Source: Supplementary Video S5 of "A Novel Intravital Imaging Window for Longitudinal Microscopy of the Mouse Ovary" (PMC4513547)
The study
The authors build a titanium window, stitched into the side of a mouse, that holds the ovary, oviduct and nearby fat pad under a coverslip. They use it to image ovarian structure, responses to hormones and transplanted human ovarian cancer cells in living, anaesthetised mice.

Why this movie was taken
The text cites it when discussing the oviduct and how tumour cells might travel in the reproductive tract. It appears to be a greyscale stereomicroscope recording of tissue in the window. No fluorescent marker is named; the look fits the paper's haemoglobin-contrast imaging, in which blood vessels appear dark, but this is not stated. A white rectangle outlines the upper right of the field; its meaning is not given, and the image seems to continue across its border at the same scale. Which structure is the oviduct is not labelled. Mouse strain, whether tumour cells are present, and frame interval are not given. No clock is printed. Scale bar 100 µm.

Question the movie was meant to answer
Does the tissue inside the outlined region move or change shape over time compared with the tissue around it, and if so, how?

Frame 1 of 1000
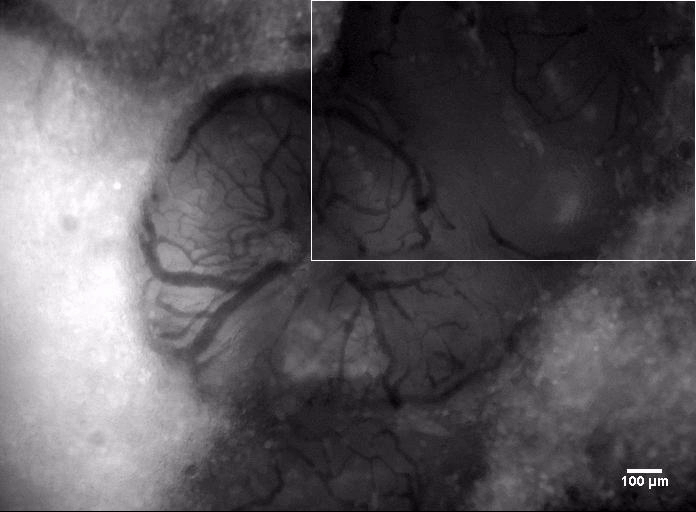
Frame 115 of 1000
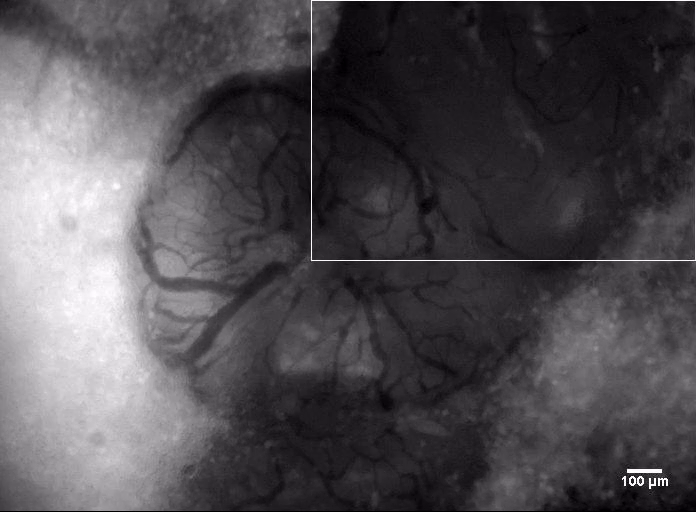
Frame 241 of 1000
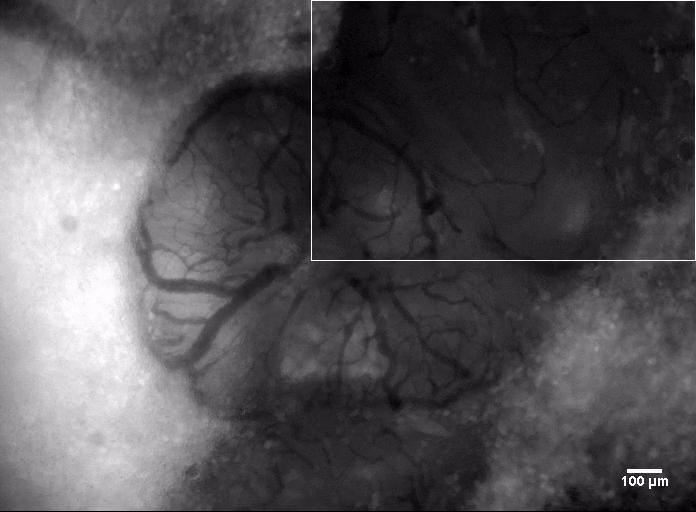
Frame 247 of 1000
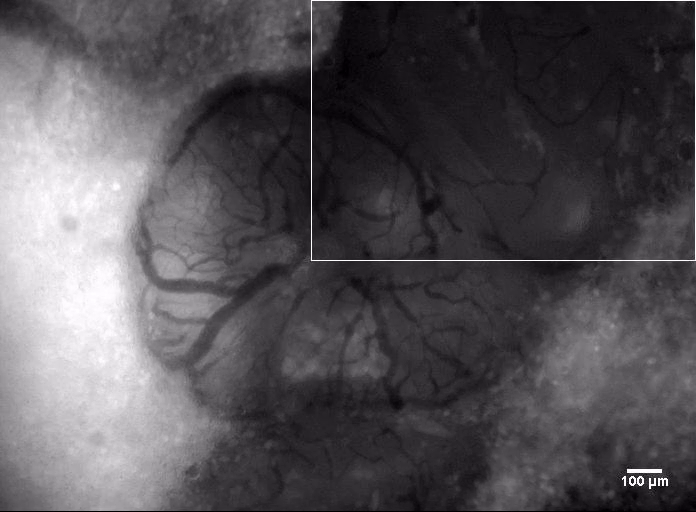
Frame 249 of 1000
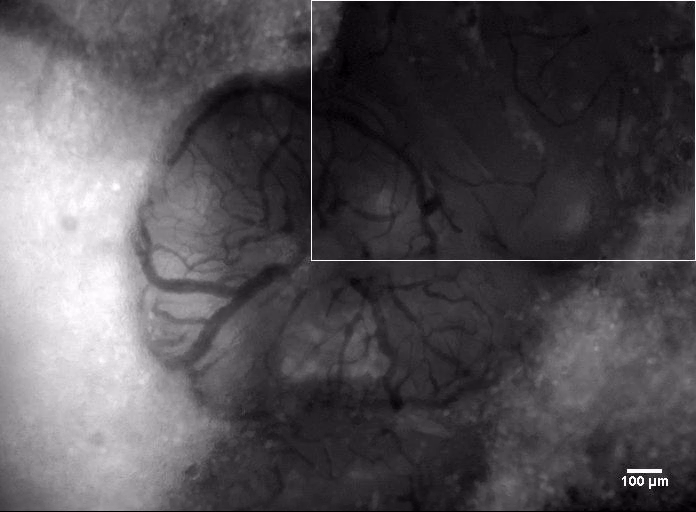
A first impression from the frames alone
The lower right wall opens and curls repeatedly, perhaps as a slow quasi-periodic cycle. Seen: the wall opens by about 60, curls mostly after 200, opens again less fully between about 257 and 375, is curled by 487, opens near 525, curls from about 720, opens near 785-810 and curls again after 930. Inference: successive like phases are roughly 200-300 frames apart, as expected if a local smooth-muscle pacemaker or recurrent waves drive this segment. Only about four cycles are present, the second opening is poorly timed, and the frame interval is unknown.

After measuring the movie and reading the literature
Oviduct wall curls repeatedly, but not like clockwork
In one living mouse, a stretch of oviduct wall curled inward in 4 of 4 proposed cycles while nearby fat barely moved, but one of the four had a different pattern that looks pulled in by neighbouring loops, so a steady local rhythm is not shown.

The lower right wall of this oviduct coil does move in and out. All 4 of 4 proposed cycles are there: the tracked branch curls inward to about frames 271, 517 and 763 and is still going inward at 999. Each inward movement is 4-14 pixels, while the fat moves 0.2-2.4 pixels between the same moments. A brief whole-field jerk at frames 739-747 sits on the third cycle and does not make it. The first reader's timing holds, with a small correction to the second opening.

The test of a single repeating local cycle came out against it. Beats 1, 3 and 4 deform the wall in a similar way (cosine with beat 1: 0.94 for beat 4, 0.78 for beat 3). Beat 2 does not (0.14), and its local deformation is less than half as large as in beats 1 and 4. During beat 2 the left coil and inner boxed loop move strongly: 47 of 54 and 22 of 22 tiles above 3 pixels. In beats 1 and 4 they hardly move: 0 of 75 and 1 of 75, 0 of 28 and 0 of 27. Beat 3 at the wall is well fitted by adding the two patterns (R2 0.954). So the apparent 250-frame cycle, which explains 71% of the vertical motion, seems to mix local events with movement passed on from neighbours. The like events alone are about 490 and 235 frames apart: a skipped beat or irregular timing. The statistics agree: a repeat beats simple drifting noise (p 0.001-0.005) but not a damped-oscillation null (p 0.61), and sideways motion does not repeat.

The likely cause is spontaneous smooth-muscle contraction. Bright clusters in the boxed loop travel down and back, and the authors call the movement contractile and peristaltic, showing one transport sequence in Supplementary Fig. S6a. Contraction itself, its active phase and a pacemaker are untested here: there is no clock, calcium signal or blocker. Some outer-tube and lower-middle tiles also move in beats 1 and 4, so an outside driver remains possible.

Recurrent oviduct contraction with to-and-fro contents, stopped by a calcium-channel blocker, is already described in anaesthetised mice. Papers on oviduct pacemakers and leaky pumping could not be opened. What remains is one small lead, from one animal and four events with windows chosen afterwards: neighbouring loops keep different timing. It needs a longer, timed recording with a muscle reporter.

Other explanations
1. Stage, breathing or focus motion, ~3%. For: the jerk at 739-747 and weak slow fat motion. Against: wall 4-14 px with fat at or below 2.4 px, and neighbouring coils unmoved in beats 1 and 4.
2. The wall is passive throughout, moved by filling or by a neighbour out of view or in depth, ~17%. For: beat 2 looks passed on; part of the segment lengthens and brightens at the trough. Against: beats 1 and 4 deform this wall with left coil 0 of 75 and 1 of 75 tiles, and inner loop 0 of 28 and 0 of 27 tiles, above 3 px. The outer boxed tube (13 of 66, 16 of 71) and lower middle (9 of 35, 8 of 35) do have moving tiles then, so an outside driver stays possible.
3. Regular local pacing with one skipped beat. For: ~490 is about twice ~235-245. Against: only three like events; indistinguishable from irregular timing.
4. A wave in one fixed direction. Not supported: lags to the distal branch change sign (left rim -16 then +10; boxed vessel -16 then +14 frames in beats 2 and 3).

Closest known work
Nearest opened: PMC13128679 (passages), anaesthetised mouse oviduct; egg complexes swing at 10-20 s intervals with muscle contractions, and nicardipine stops peristalsis and the swing. Same: recurrent contraction and to-and-fro contents in vivo. Differs: known clock, drug test, ampulla around ovulation; the passages read do not compare loops beat by beat. PMC13505511 (passages opened): review noting back-and-forth motion of contents from peristalsis in several species. Not openable, known by title only: PMC2804825 (oviduct pacemaker cells), PMC12339303 (oviduct as leaky peristaltic pump), PMC9989328 (intrinsic oviduct pacemaker activity). Left as new: only the beat-by-beat mismatch between loops in this one recording.

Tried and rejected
One repeating local cycle: rejected for beat 2 by pattern. Clock-like period: not separable from damped oscillation. Fixed-direction wave: lags change sign. My earlier wording that alternate beats stay local was too wide: it holds for the left coil and inner boxed loop, not for every neighbour. Tracks dropped: first right-fat window (contained the scale bar) and top-coil x (stuck near zero, probably the drawn box edge). Outer-tube single track is unreliable during the bolus (match down to 0.45). Splices or repeats: no duplicate frames; large frame differences are brightness steps or the jerk. Seconds per frame could not be recovered.

